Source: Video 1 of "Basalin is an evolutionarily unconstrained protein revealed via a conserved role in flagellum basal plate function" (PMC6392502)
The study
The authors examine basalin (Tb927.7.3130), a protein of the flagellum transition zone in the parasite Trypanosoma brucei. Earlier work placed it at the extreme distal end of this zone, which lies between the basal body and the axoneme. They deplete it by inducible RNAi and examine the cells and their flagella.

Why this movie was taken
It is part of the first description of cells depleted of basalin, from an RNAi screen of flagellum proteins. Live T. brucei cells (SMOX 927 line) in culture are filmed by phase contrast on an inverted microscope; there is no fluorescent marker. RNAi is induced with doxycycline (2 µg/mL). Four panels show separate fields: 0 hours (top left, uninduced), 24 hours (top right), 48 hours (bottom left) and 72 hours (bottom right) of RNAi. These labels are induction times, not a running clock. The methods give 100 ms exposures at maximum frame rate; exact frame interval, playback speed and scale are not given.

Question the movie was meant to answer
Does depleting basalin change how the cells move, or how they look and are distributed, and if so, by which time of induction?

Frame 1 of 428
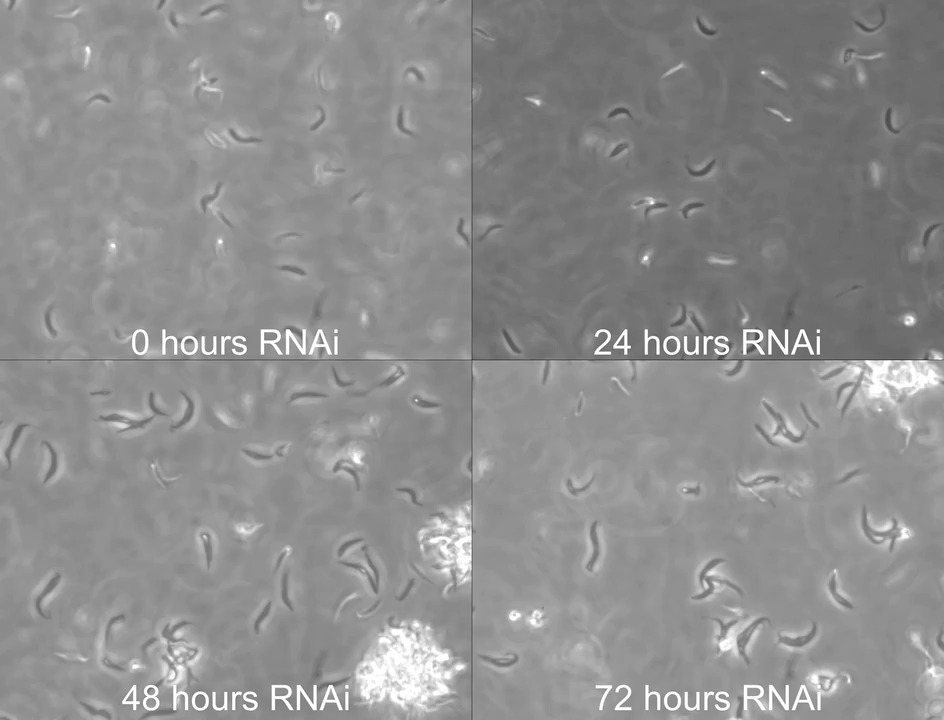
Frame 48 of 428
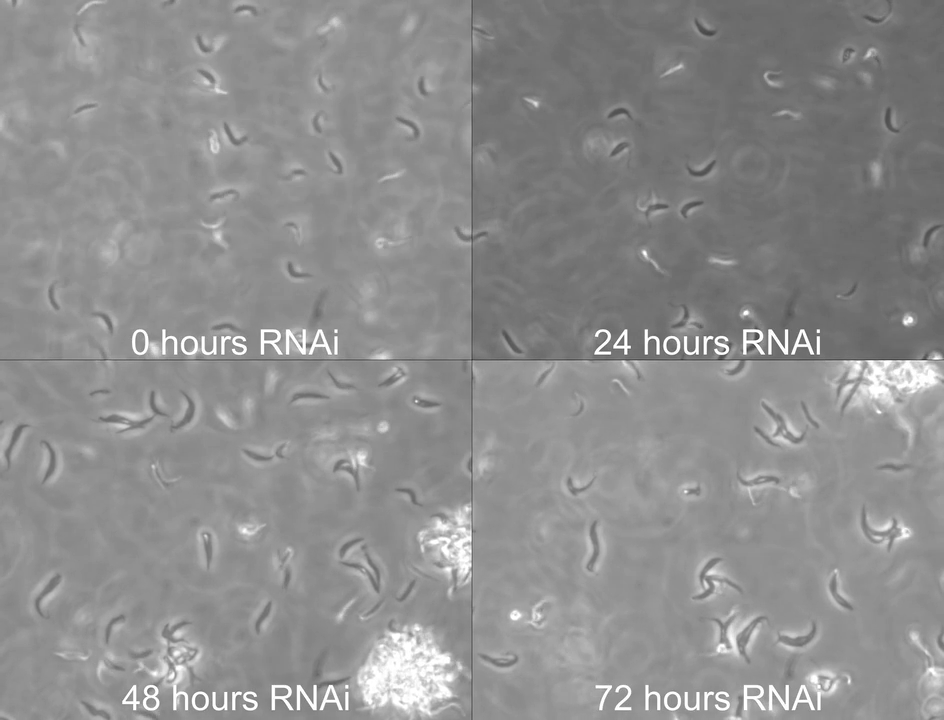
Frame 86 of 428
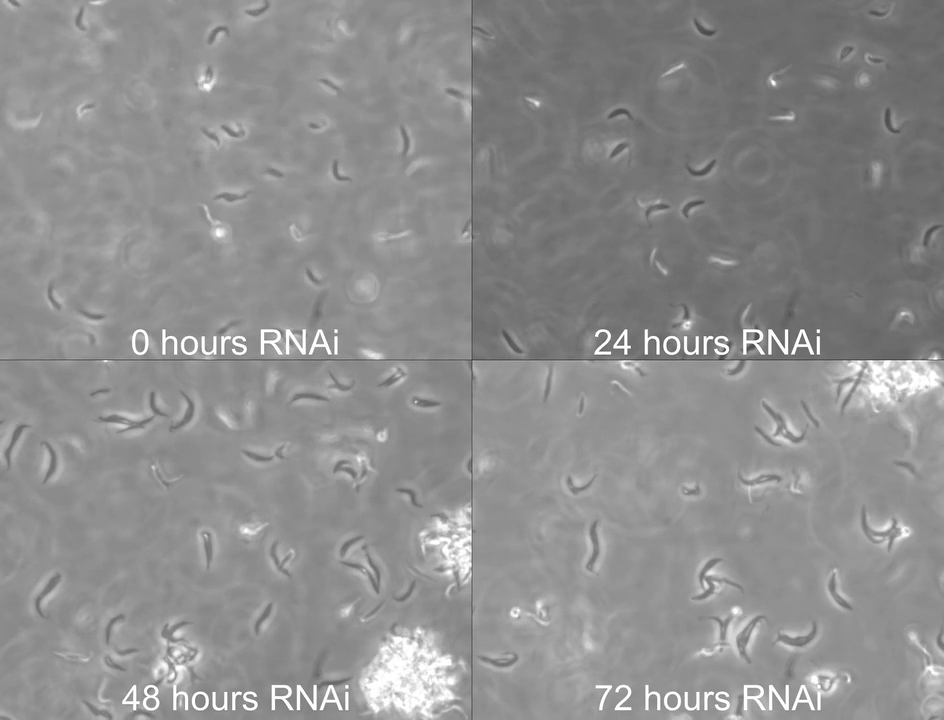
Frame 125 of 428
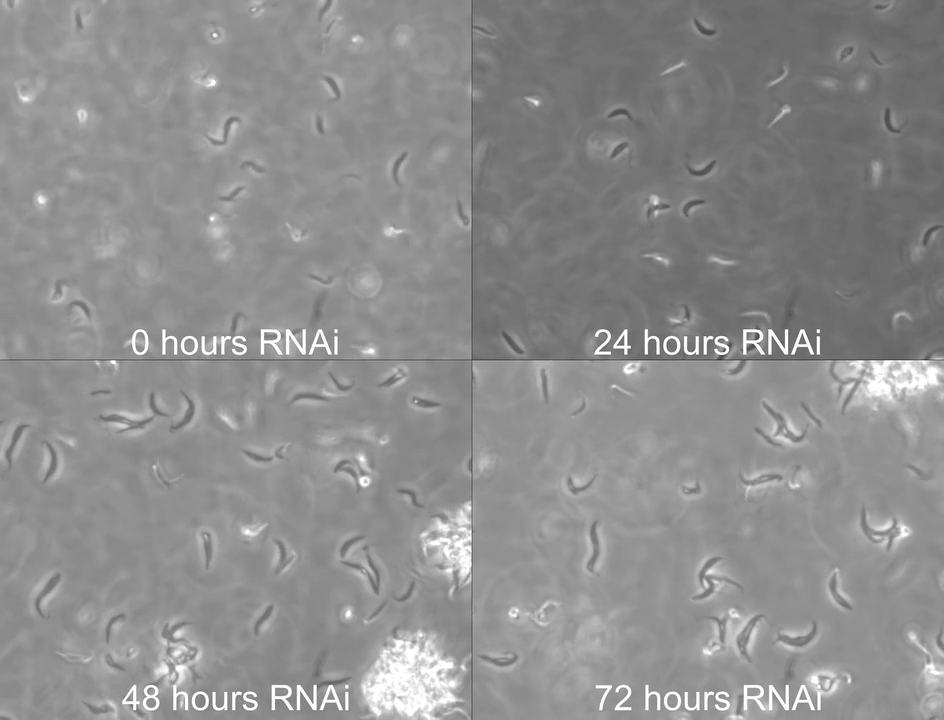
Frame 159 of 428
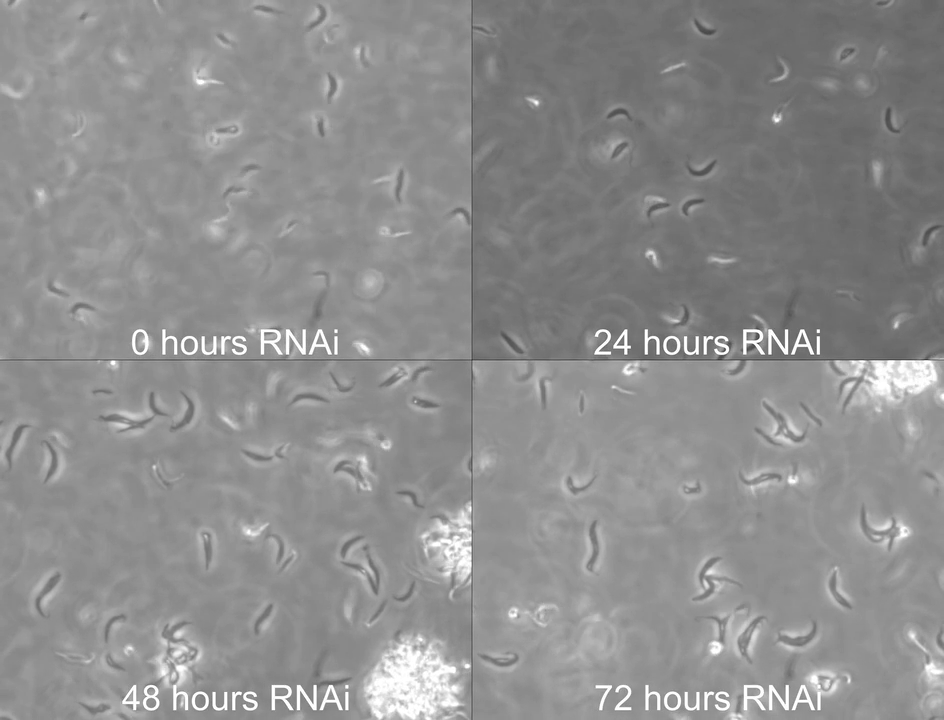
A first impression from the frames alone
Most cells have lost effective movement by 24 h, before large clumps are seen. Seen: uninduced cells fold, tumble and cross the focal plane almost continuously, while most 24 h cells keep their place and curve. No large aggregate is present at 24 h; aggregates are there at 48 and 72 h. Inference: the motility defect comes first, and clumping is a later consequence or needs more divisions. Established: trypanosomes with motility defects often clump or fail to separate. Limit: one field per time point and no doxycycline-only control.

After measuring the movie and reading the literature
Trypanosomes stop swimming before large clumps show
In the single field filmed one day after switching off the flagellum protein basalin, 8 or 9 of 19 parasites lie rigid and no clump is visible, while clumps appear in the fields filmed at two and three days; whether the stillness causes the clumping was not tested.

First, what is untested: no doxycycline-only control, replicate field, basalin measurement in the filmed line, or time point between 24 and 48 h exists in these files. Cause and generality are inference.

The observation holds. Repeated file frames were removed. Over 39 distinct images, 8 or 9 of 19 trypanosomes are rigid at 24 h and none of 17 or 27 at 0 h. In the focal layer, 21 of 26 sampled objects keep place and shape at 24 h against 0 of 26 at 0 h; cells recur in these pooled counts. 'Most' is therefore true in focus and about half overall. Remaining 24 h cells still fold or rotate.

No group above 900 px occurs in five sampled images at 0 or 24 h; 4-5 occur at 48 h and 7 at 72 h. The same measure thus finds clumps that are visible. But the later fields have five to ten times more dark area, and each time is one field.

Several results count against a simple chain. The rigid fraction does not rise after 24 h, although basalin-positive cells fall to about 39% and 12% in the paper's tagged line. Immobility is commoner in the focal layer, so settled or stuck cells inflate it. In the Leishmania movie the knockout is still and clumped, yet basalin add-back cells, which are not rescued and mostly lack visible flagella, show no large clump. My earlier reading that add-back cells swim came from a pixel measure confounded by drift, and is withdrawn.

The paper calls affected cells paralysed and cites this video; I found no 24 h motility statement or discussion of clumps. In a tagged line every cell is basalin-positive at 24 h, and about 14% of dividing cells have a negative new flagellum. The filmed field exceeds that (P=0.003 and 0.0005, non-independent cells). Quicker knockdown in the filmed line plus settling is the likeliest reason; a basalin threshold is possible.

The order is already known in kind. TbIC138 RNAi gives abnormal motility by 24 h and clusters by 48 h. Paralysed central pair and spoke mutants are reported to cluster afterwards, and agitation rescues them. Hydin RNAi takes over five days to clump. What is new is only one field's early onset for basalin. The decisive test is motility, basalin and cluster size in one untagged line through 48 h, with density matched, with and without agitation, beside doxycycline-treated parental cells.

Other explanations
1. Settling or focal-plane selection as main cause of the high 24 h fraction (about 20%). For: in-focus 21/26 against bright 25/48. Against: 0 h in-focus 0/26, so non-swimmers must already exist at 24 h.
2. Non-specific immobility or sticking: doxycycline, cooling, handling, dish (about 15%). For: no control; plateau from 24 h does not follow basalin level. Against: vigorous neighbours in the same 24 h field.
3. Clumps already present at 24 h outside the field (about 20%). For: one field of about 20-28 objects; later fields denser and possibly chosen. Against: 0 groups above 900 px in five images at 24 h against 4-7 later.
4. Clumping driven by density or by the division defect independently of motility (about 25%). For: denser 48/72 h fields; aberrant cells rise at 48/72 h; basalin add-back not clumped. Against: agitation rescue in other mutants.
5. Basalin partly lost, below the level needed for a central pair yet scored positive (about 15%). For: 100% positive at 24 h. Against: scored in a different line; not measured in the movie.
Rivals can act together, so these do not sum to one.

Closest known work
Nearest: PMC4640498 (TbIC138 RNAi; opened). Same: abnormal motility by 24 h, clusters visible by 48 h and growing; agitation separates cells but clusters re-form. Differs: inner-arm dynein regulator, 24 h defect mainly slow or abnormal beating, smaller clusters.
PMC1579245 (trypanin, bloodstream form; opened in passages): reviews that paralysis in spoke and central pair procyclic mutants is invariably followed by late cytokinesis failure and clusters, rescued by agitation. Same sequence; no basalin.
PMC2048497 (TbHydin RNAi; opened in passages): most cells do not locomote at 72 h; no clumping until over 5 days. Motility lost first, but much longer gap.
PMC6392502 (source; opened).
PMC10629824 (TbTAX-1; not opened, abstract opening only): RNAi dramatically affects motility.
Left as new: only the 24 h onset for basalin in one field, and its mismatch with the staining of a different line.

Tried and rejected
Correction: my first draft said Video 2 add-back cells move, from dark-pixel survival (LmxM add-back 0.18, basalin add-back 0.08). Wrong use: both add-back panels shift by about 4-14 px upward in five sampled images, so drift or flow lowers survival, and the basalin add-back is not rescued. Template tracking in Video 2 also fails its control: it checks parent objects still, though parent cells change place by eye (likely fixed background). I use no motility number from Video 2.
Whole-frame differences were dominated by repeated frames. Magnification change: isolated dark-cell median length 24, 26, 27, 27 px, width 4.5 px, so no sign. Separate dark/bright pieces split single cells. By-eye 12/24 behind a test in a check was dropped for the automatic 8-9/19. The strict test at 48/72 h is lower (3-7 of 12-20); neighbours may disturb templates, so I claim neither rise nor recovery.

